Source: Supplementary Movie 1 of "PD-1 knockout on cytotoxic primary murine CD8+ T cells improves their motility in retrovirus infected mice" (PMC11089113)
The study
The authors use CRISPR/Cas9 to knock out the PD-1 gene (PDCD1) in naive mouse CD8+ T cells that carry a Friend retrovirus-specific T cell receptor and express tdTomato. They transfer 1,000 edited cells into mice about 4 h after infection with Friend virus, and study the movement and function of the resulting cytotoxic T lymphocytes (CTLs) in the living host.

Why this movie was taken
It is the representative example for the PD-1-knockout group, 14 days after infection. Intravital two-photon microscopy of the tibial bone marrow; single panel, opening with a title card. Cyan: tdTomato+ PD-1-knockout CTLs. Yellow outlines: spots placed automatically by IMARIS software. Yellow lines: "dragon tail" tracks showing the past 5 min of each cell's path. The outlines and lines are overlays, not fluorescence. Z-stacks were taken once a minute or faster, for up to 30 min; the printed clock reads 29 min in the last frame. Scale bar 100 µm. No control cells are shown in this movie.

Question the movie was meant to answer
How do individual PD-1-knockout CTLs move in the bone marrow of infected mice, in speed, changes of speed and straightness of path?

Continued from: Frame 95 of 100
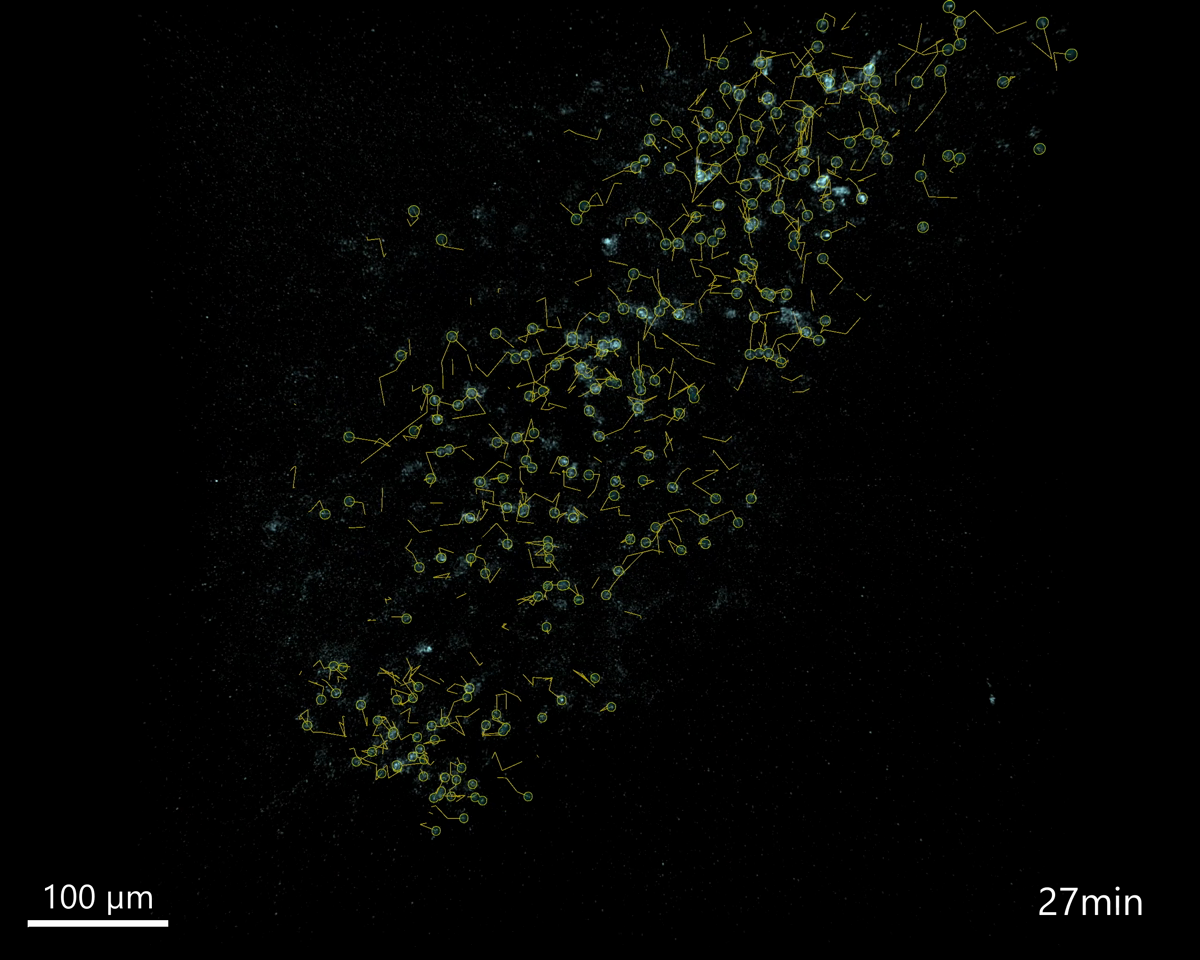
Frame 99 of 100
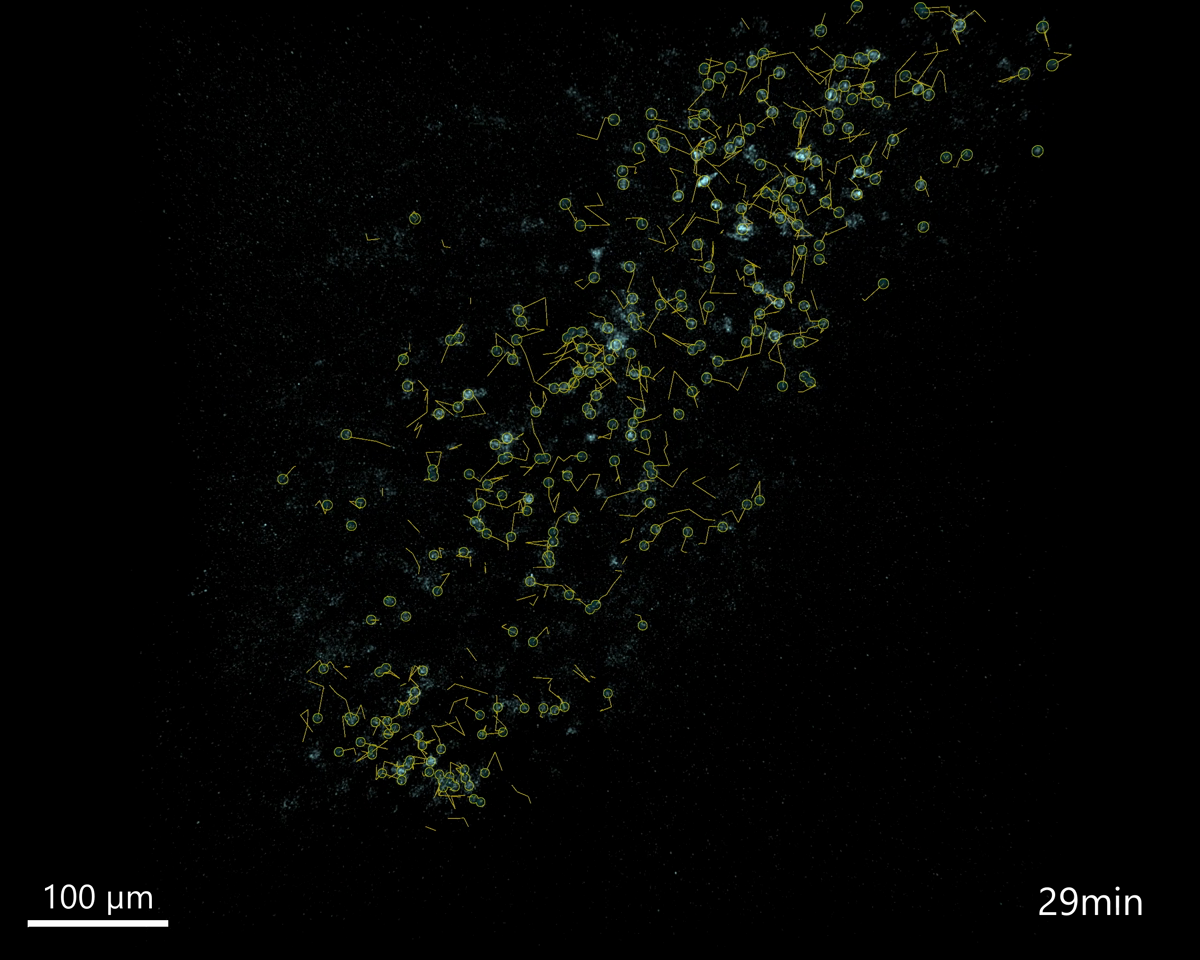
The PD-1-knockout CTLs end the recording as they began, with roaming and arrest side by side. On the open flank below the waist, an isolated cell has just run about 30 µm and then holds within roughly 3 µm from 27 to 29 min. Its run and stop are clearer than those in the crowd; receptor signalling or adhesion could halt it.

At the waist, a bright cell also holds within about 5 µm, where one has been since 10 min. In the last minute the spots within 30 µm of it rise from about 7 to about 16, but linked tracks there show no net movement toward it. Cells newly coming into the imaged depth or newly detected therefore explain the crowding better than recruitment. In the upper group, a compact cell still sits within about 6 µm of its place in every minute since the start, whereas the crowded site at the outer edge has lost its bright bodies.

The isolated untracked body outside the upper group gives way to two at 28 min, one fading by 29, so whether it was a slow CTL is unclear.

Overall, the movie supports varied speeds, frequent turns and both brief and long stops, but shows no killing and cannot say what PD-1 loss changes.

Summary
By day 14, virus-specific PD-1-knockout CTLs densely populate the infected marrow, with roughly 220-300 tracked at any minute. They must descend from a small transferred population, so they have expanded greatly, most likely driven by viral antigen. T cells typically search by amoeboid crawling and slow when receptor signalling or adhesion holds them; without PD-1, one brake on receptor signalling should be missing.

From 0 to 29 min the CTLs kept mixing search with holding, and their typical pace did not change. Neighbours moved in different directions with no shared drift. One isolated cell averaged about 18 µm/min from 8 to 10 min, then covered 21 µm and only 9 µm in the next two minutes. Another ran almost straight for nearly 70 µm from 22 to 26 min. Meanwhile a compact cell in the upper group kept its place for the whole recording, and one at the band's waist from 10 min on. In the upper group, crowds formed and loosened within minutes, most clearly at 4-8 and 19-24 min. No killing was identifiable.

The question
Partly. Among steps that could be followed along the drawn tracks, the median speed was about 5 µm/min; about 12% were below 2 and a fifth above 10, with only 1-2% above 20. Single cells changed speed from minute to minute by more than cells differed from one another, seen most directly at 10-12 min (frames 61-65), 19-22 min (frames 79-85) and 25-29 min (frame 99). Paths were mostly crooked: over 5 min the median net distance was about 0.43 of the path length, no straighter than steps in random directions would give. This fits local, undirected search, with rare straight runs (frames 73, 89-95).

These numbers come from the overlay in projection, which hides movement in depth; one-minute sampling hides turns, and crowding invites linking errors that would make paths look more crooked. In the same model, unedited CTLs had a median track speed near 8 µm/min at day 10 and were slower at day 14, when regulatory T cells suppressed them (PMC10371334), but differing analysis prevents a direct comparison. Without control cells here, no feature can be attributed to PD-1 loss.

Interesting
First, two sites hold a cell-sized bright body within about 6 µm for a long time: one in the upper group in every minute from 0 to 29, and one at the waist from 10 min on. A bright body would lie that close to a typical tracked position only about 4% of the time. They could mark infected cells or adhesive niches, but also phagocytes holding tdTomato+ debris. I am confident of the occupancy, less so that each is one CTL. In this model, contact times with peptide-bearing and control target cells were nearly the same (PMC10371334), so holding alone does not prove antigen recognition. Labelled infected cells and phagocytes, with a calcium reporter in the CTLs, would test this.

Second, crowds in the upper group gather and loosen within minutes, and some of their brightest bodies lack spots, although most bright bodies elsewhere have one. CTLs may share brief contacts; depth overlap is the main alternative. I am moderately sure. Three-dimensional segmentation of mixed-colour CTLs, with a reporter of target death, would help.

Third, a CTL-poor strip separates the lower group from the rest throughout, with roughly half the spot density of its flanks or less, and it is emptiest near the end. It could be a vessel, bone or antigen-poor marrow, or simply poorly imaged tissue. I am fairly sure of the low density, but unsure of the cause. Vessel dye, second-harmonic bone signal and a virus reporter would distinguish these.

